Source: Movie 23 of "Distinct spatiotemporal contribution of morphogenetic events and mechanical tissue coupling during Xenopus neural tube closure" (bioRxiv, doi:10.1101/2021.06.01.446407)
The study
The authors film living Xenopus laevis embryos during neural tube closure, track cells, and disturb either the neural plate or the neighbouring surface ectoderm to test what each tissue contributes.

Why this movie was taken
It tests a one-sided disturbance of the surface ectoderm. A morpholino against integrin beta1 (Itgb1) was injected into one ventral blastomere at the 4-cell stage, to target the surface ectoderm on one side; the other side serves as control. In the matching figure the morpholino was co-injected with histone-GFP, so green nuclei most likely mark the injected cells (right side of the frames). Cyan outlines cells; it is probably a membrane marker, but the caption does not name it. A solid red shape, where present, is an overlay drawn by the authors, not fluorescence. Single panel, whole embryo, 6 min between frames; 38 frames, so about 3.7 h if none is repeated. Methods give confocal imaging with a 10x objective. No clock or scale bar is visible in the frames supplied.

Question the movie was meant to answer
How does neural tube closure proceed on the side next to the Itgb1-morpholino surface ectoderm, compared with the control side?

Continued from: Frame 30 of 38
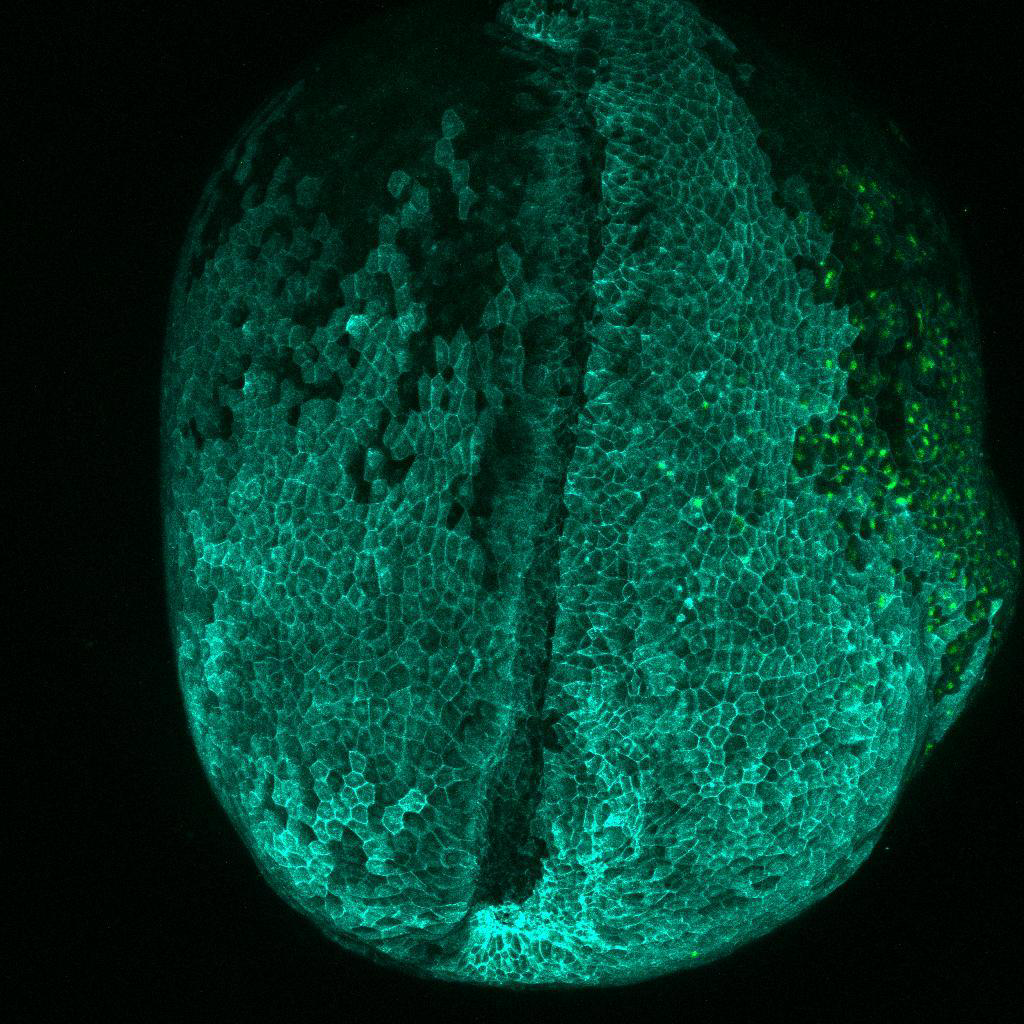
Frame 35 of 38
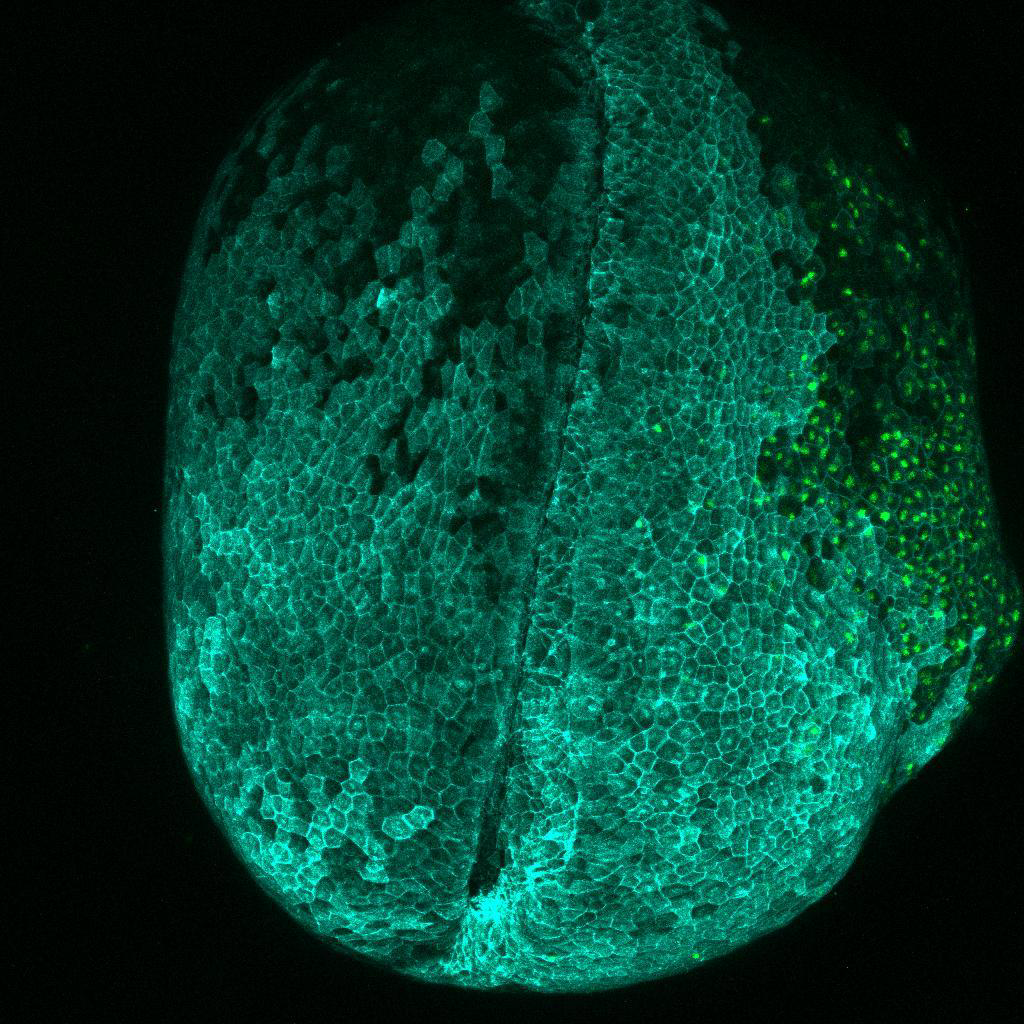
The neural groove is closing to a seam, but asymmetrically. The control fold's ectoderm now meets cells beside the midline on the morphant side along most of the axis, hiding the weakly labelled control half of the plate. Only a narrow wedge of that half stays open at the broad, probably anterior end.

The morphant side has now formed its own fold edge, seen as a straight bright crease parallel to the seam and well short of it in the broad half. Between crease and seam lie small cells stretched across the axis, which are probably plate still exposed; the seam therefore need not mean two matched folds have fused. The morphant half-plate narrows by about 30–40% over these 30 minutes, faster than before, so this side is bending late rather than failing. In the broad half it still has about a quarter of its starting width, roughly twice the fraction left on the control side.

Toward the notch, control landmarks gain roughly 15–25% on the midline, the morphant border only 5–8%, so the lag persists. In the broad half, the gap shuts mainly because the midline cells shift toward a nearly stationary control flank. Polygonal cells outside the morphant crease look broader, and landmarks in that ectoderm move apart across the axis by 15–20%, as expected of a sheet being pulled medially while its lateral, Itgb1-depleted part lags. More morphant nuclei face us, which could reflect some roll.

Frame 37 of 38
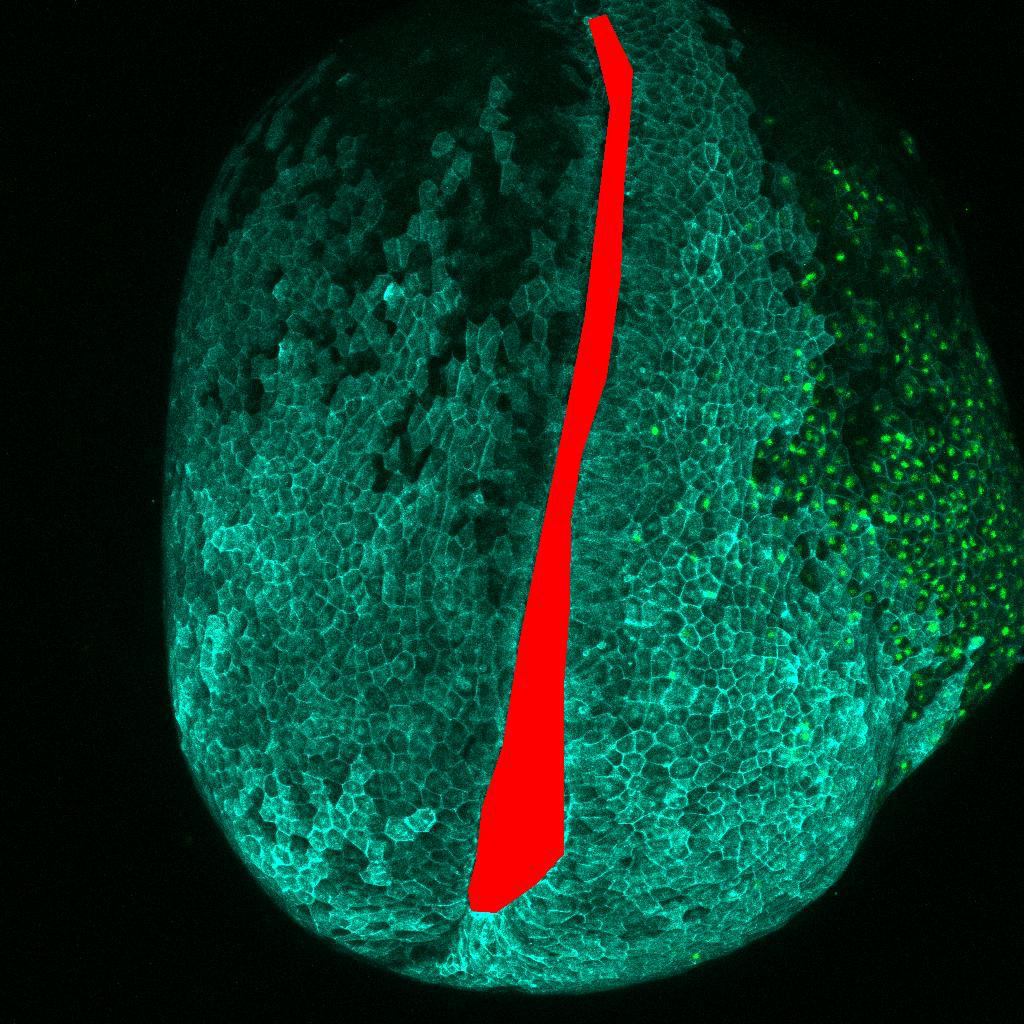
Closure has not visibly progressed beyond a slight advance. In the first six minutes, control-side and morphant-side ectoderm both edge medially, by about 1–5% at most landmarks. The tissue beneath the authors' overlay is then identical to the frame before, so this is the same time point, 210 minutes, repeated to annotate it.

The authors' overlay marks the closure defect, most likely the neural plate still uncovered by ectoderm. It lies almost wholly on the morphant side: one border follows the seam, where control ectoderm has reached roughly the midline, and the other follows the crease of the late morphant fold. It covers the small, stretched cells between them and is widest at the broad, probably anterior end. An otherwise undisturbed embryo in a companion movie also closes its caudal plate first and keeps a rostral wedge open last, so the anterior widening alone is not the defect; its one-sidedness is.

Hardly any cells around the opening carry histone-GFP. Of roughly 320 visible morphant nuclei, only about six lie within four cell widths of it, while most lie farther laterally. The delay therefore appears to reach cells that are probably Itgb1-competent, as expected if poorly spreading ectoderm holds back the plate mechanically. Morpholino in unseen deep cells, and natural asymmetry in this single embryo, remain alternatives.

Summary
Neural tube closure couples two sheets: the neural plate converges, extends and bends, while attached surface ectoderm must follow medially to cover it. Over the first 54 minutes (frames 1–10) the plate narrowed on both sides without distinct folds, lengthening mostly in its notch-end, probably caudal half. By 72 minutes (frame 13) convergence had quickened equally on both sides and a control-side cell had a shrunken apex, consistent with apical constriction. By 114 minutes (frame 20) small-apex cells on that side formed a compact, elongated strip, and by 174 minutes (frame 30) a sharp fold edge ran along much of the axis. Morphant-side cells bent later, first around a shallow dimple and then, by 204 minutes (frame 35), along a fold edge of their own. By then control ectoderm had reached roughly the midline, hiding most of the control half-plate. The authors' overlay (frame 37, a repeat of the 210-minute time point) marks the defect, most likely uncovered plate, mainly on the morphant side. Integrin β1 probably lets ectoderm thin and spread over fibronectin; without it, the sheet may act as drag. In related *Xenopus* work the ectoderm follows the plate passively, and thickening it on one side by disturbing focal adhesion kinase also impairs closure there (PMC9868421).

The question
The movie answers this partly. Closure advances further on the control side and lags beside the Itgb1-morphant ectoderm, without stopping there. Up to frame 15 the two half-plates narrow equally; a slight control lead at frame 20 becomes clear between frames 20 and 25 (about 25–30% narrowing against 15–20%) and doubles between frames 25 and 30 (about 40% against 20%). The defect therefore falls on bending and covering of the plate rather than on its early convergent extension. At frames 35–37 the remaining opening lies mostly on the morphant side. It is widest at the probable anterior end, but an otherwise undisturbed companion embryo also closes there last, so the asymmetry is the informative part. Most histone-GFP nuclei lie lateral to the opening, so a mechanical effect from neighbouring ectoderm is plausible. The movie measures no force, and unseen deep neural cells could carry morpholino. Uneven membrane labelling, embryo roll, the inferred meaning of the overlay and the single embryo also limit the conclusion, and no rescue or control morpholino is shown.

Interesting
1. The midline in the broad half moves toward the control flank as the gap narrows (frames 20–35). Unequal lateral resistance could displace it. The shift is fairly sure, its cause is not, because roll contributes. Laser cuts in each flank, with recoil measured, would test whether morphant ectoderm resists more.

2. GFP-negative morphant-side plate cells between the seam and the late morphant fold edge are stretched across the axis (frames 30–36). They may be caught between medial pull and a resisting flank, though active rearrangement could also align them. I am moderately sure of the stretching. Cell-shape tracking with junction ablation, plus a deep-layer lineage label, would separate these explanations.

3. The morphant flank bulges and creases from about frame 25, and the bulge persists to frame 37. The sheet may fail to thin, buckle, or detach from its fibronectin matrix. The bulge is clear, its cause uncertain; mounting pressure is possible. Optical sections with fibronectin staining, replicate embryos and morpholino-resistant Itgb1 rescue would test this.

